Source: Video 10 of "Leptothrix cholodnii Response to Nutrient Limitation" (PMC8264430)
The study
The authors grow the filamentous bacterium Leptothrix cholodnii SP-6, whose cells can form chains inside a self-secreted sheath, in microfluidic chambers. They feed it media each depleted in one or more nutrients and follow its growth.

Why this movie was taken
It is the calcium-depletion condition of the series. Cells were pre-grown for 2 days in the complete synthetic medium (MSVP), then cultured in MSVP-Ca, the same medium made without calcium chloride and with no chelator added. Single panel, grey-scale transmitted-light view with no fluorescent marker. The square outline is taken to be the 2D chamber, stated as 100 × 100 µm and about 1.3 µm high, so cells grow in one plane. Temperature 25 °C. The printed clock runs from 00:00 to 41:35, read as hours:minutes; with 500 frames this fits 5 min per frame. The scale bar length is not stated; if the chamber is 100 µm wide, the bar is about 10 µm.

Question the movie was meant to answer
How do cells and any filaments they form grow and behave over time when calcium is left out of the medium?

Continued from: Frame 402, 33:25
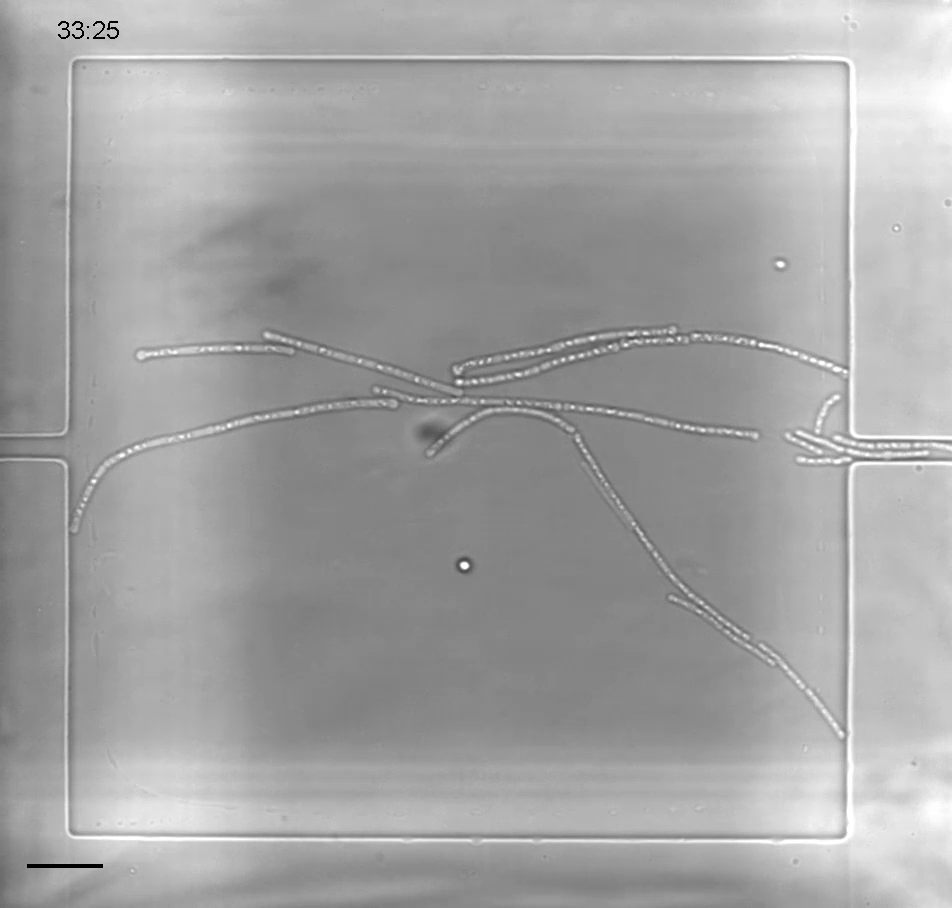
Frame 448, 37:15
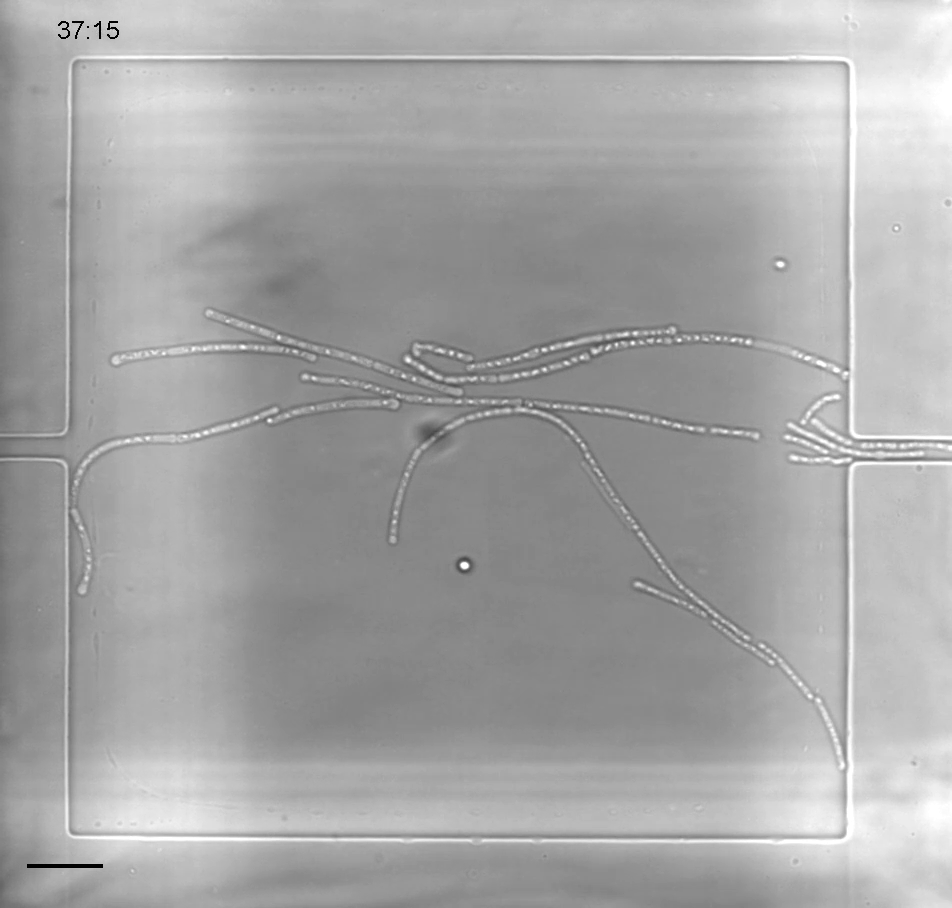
Blocked tips keep forcing the chains to bend and part as they grow without added calcium, and a second stretch of cells empties. In the wall-braced chain, a segment about 5 µm long dims from about 35:30 and loses its last granules by 37:15, while the cells beside it keep theirs. It still joins its neighbours in line, so dead cells or their envelope can hold a chain together. As with the third lineage's static ghost, lysis fits, and low calcium could contribute.

The lower middle chain slides about 4 µm along the opposite wall by 34:05, pauses, then creeps a further 3 µm and stalls by 36:00. Compression kinks a junction beside the wall by 35:20, the tip segment bows inward, and farther back another junction slips into a short overlap by 37:15. The wall-side lineage's tips meet the upper middle chain and turn aside; a piece about 7 µm long breaks out of line at the inner fragment's tip by 36:35.

In the third lineage, the long piece follows the innermost one around the arch, driving its tip about 12 µm onward. They stay end to end, so pushing continues. Its outer end is turned along the side wall and kinks at a junction by 35:20.

Summed lengths reach about 92, 178 and 118 µm for the wall-side, middle and third lineages. Doubling in roughly 17, 12 and 13 h supports gradual slowing, though not specifically calcium exhaustion.

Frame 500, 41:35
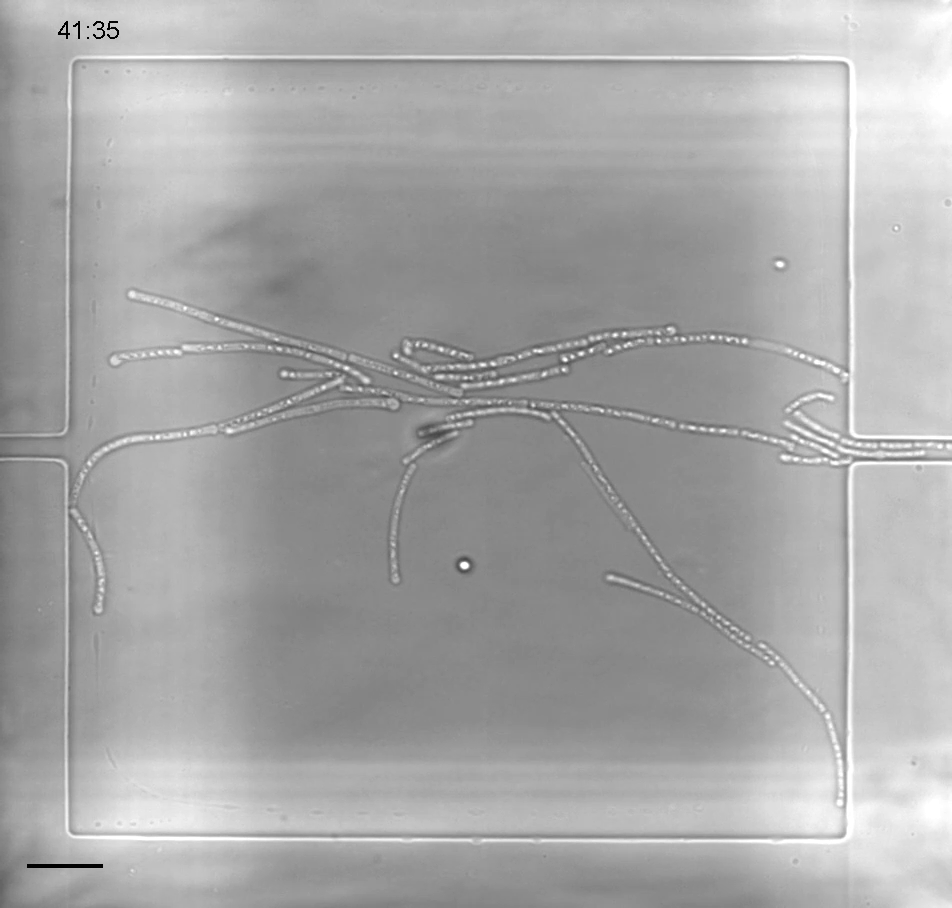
The filaments are breaking into shorter overlapping chains while still growing without added calcium, so growth and cohesion remain largely uncoupled to the end. In the third lineage, the arch's tip advances nearly 4 µm by 38:40, then slows sharply. Its bend has slipped at one joint by then, yields again by 39:55 and is several offset pieces by 41:35, so the push from behind is now spent on sliding at joints. The wall-side inner fragment likewise splits into several staggered pieces. The recently emptied segment of the wall-braced chain does not yield: it stays in line between its living neighbours.

In the middle lineage, the lower chain's overlap grows from about 1 to 16 µm because its tip is caught at the opposite wall; only after 40:50 does that tip slip and its bow relax. The long chain sheds an inner piece of about 8 µm, and its outer end advances another 4 µm into the arriving chains.

Summed lengths are about 107, 220 and 138 µm for the wall-side, middle and third lineages, doubling in roughly 20, 14 and 18 h. Slowing continues, but overlaps blur these estimates. Weak or missing sheath fits the fragmentation, and the intact filaments of the complete-medium movie support a role for calcium.

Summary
Leptothrix filaments depend on cell growth to supply new cells and on cohesion, normally helped by a secreted sheath, to keep daughters in line. Here the two are largely uncoupled. Three rods, about 3.5 to 6 µm long, began at 00:00. Two were clearly elongating by 04:10. The third lagged until about 05:00, then doubled in under 4 h up to 12:50. By 17:10 each lineage was a chain of roughly 28 to 33 µm. The wall-side founder had parted by 12:50, but its pieces stayed aligned and nearly touched again.

From about 17:45, growth against surface drag, walls and neighbours probably compressed the chains. Division junctions kinked and slipped, leaving pieces sliding past each other (22:30, 26:35). After the middle chain reached the opposite wall at 31:55, tips caught, bent and slipped. Two short stretches of cells emptied, one from 21:10 and one from about 35:30. By 41:35 many shorter pieces overlapped. Summed lengths reached about 107, 220 and 138 µm, while doubling times lengthened from roughly 4 to 8 h to 14 to 20 h. Chains also entered from the channel.

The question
The cells grow for more than 41 h without added calcium and form chains tens of micrometres long (00:00, 06:10, 17:10), but these part at junctions and overlap (22:30, 26:35, 41:35). The study's complete-medium movie differs in both respects. There, two filaments double in about 2.4 h and reach 70 to 75 µm by 10:30 without parting, even where one bends sharply against the other. In the movie with the calcium chelator EGTA, filaments that were whole in complete medium show open and offset joints from the first minutes of the EGTA sequence, and later overlap as they do here. Together these make weak cohesion from missing calcium the likeliest reading, with slower growth as well. Limits remain: three founders here, two filaments in a shorter control, no measure of residual calcium, and no sheath resolved around the cells. Drag or another depleted nutrient could add to the slowing. Shedding of pieces is not unique to calcium lack, since a related Leptothrix sheds ensheathed fragments in ordinary medium (PMC5037351). Restoring calcium would be the decisive test.

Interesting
1. Two segments died or emptied while their neighbours grew. A 12 µm stretch of the third lineage shrank by about 1 µm within five minutes at 21:10, lost distinct granules by 22:30 and faded to an outline; a 5 µm stretch at the wall emptied by 37:15. I am fairly confident of loss of contents, less of the cause. Calcium suppresses autolysis in Leptothrix (PMC4381217), so more lysis may be expected without it. Viability and membrane dyes, with and without calcium, would test this.

2. The middle founder left two faint parallel lines about 1 µm apart where it had slid (by 04:10), still there after 22:00. They may be polymer laid on the surface or a thin emptied sheath. They are close to the detection limit, so I am only moderately confident. Labelled nanofibrils or lectin staining would tell.

3. Junctions tolerate sharp bending but yield to sideways offset, as in the hooked middle chain at 33:20 and its nearby overlap. Daughters may be joined by a flexible link that is weak in shear, with no tight tube around them. I am moderately confident. Electron microscopy and micromanipulation with and without calcium would test it.

4. The chain tip at the opposite wall alternately catches and slips, and at 33:25 a hook springs partly straight. Growth probably stores elastic energy that is released when adhesion fails. I am fairly confident of the stick-slip, less so of polymer as the grip. Faster imaging and changed surface coatings would help.

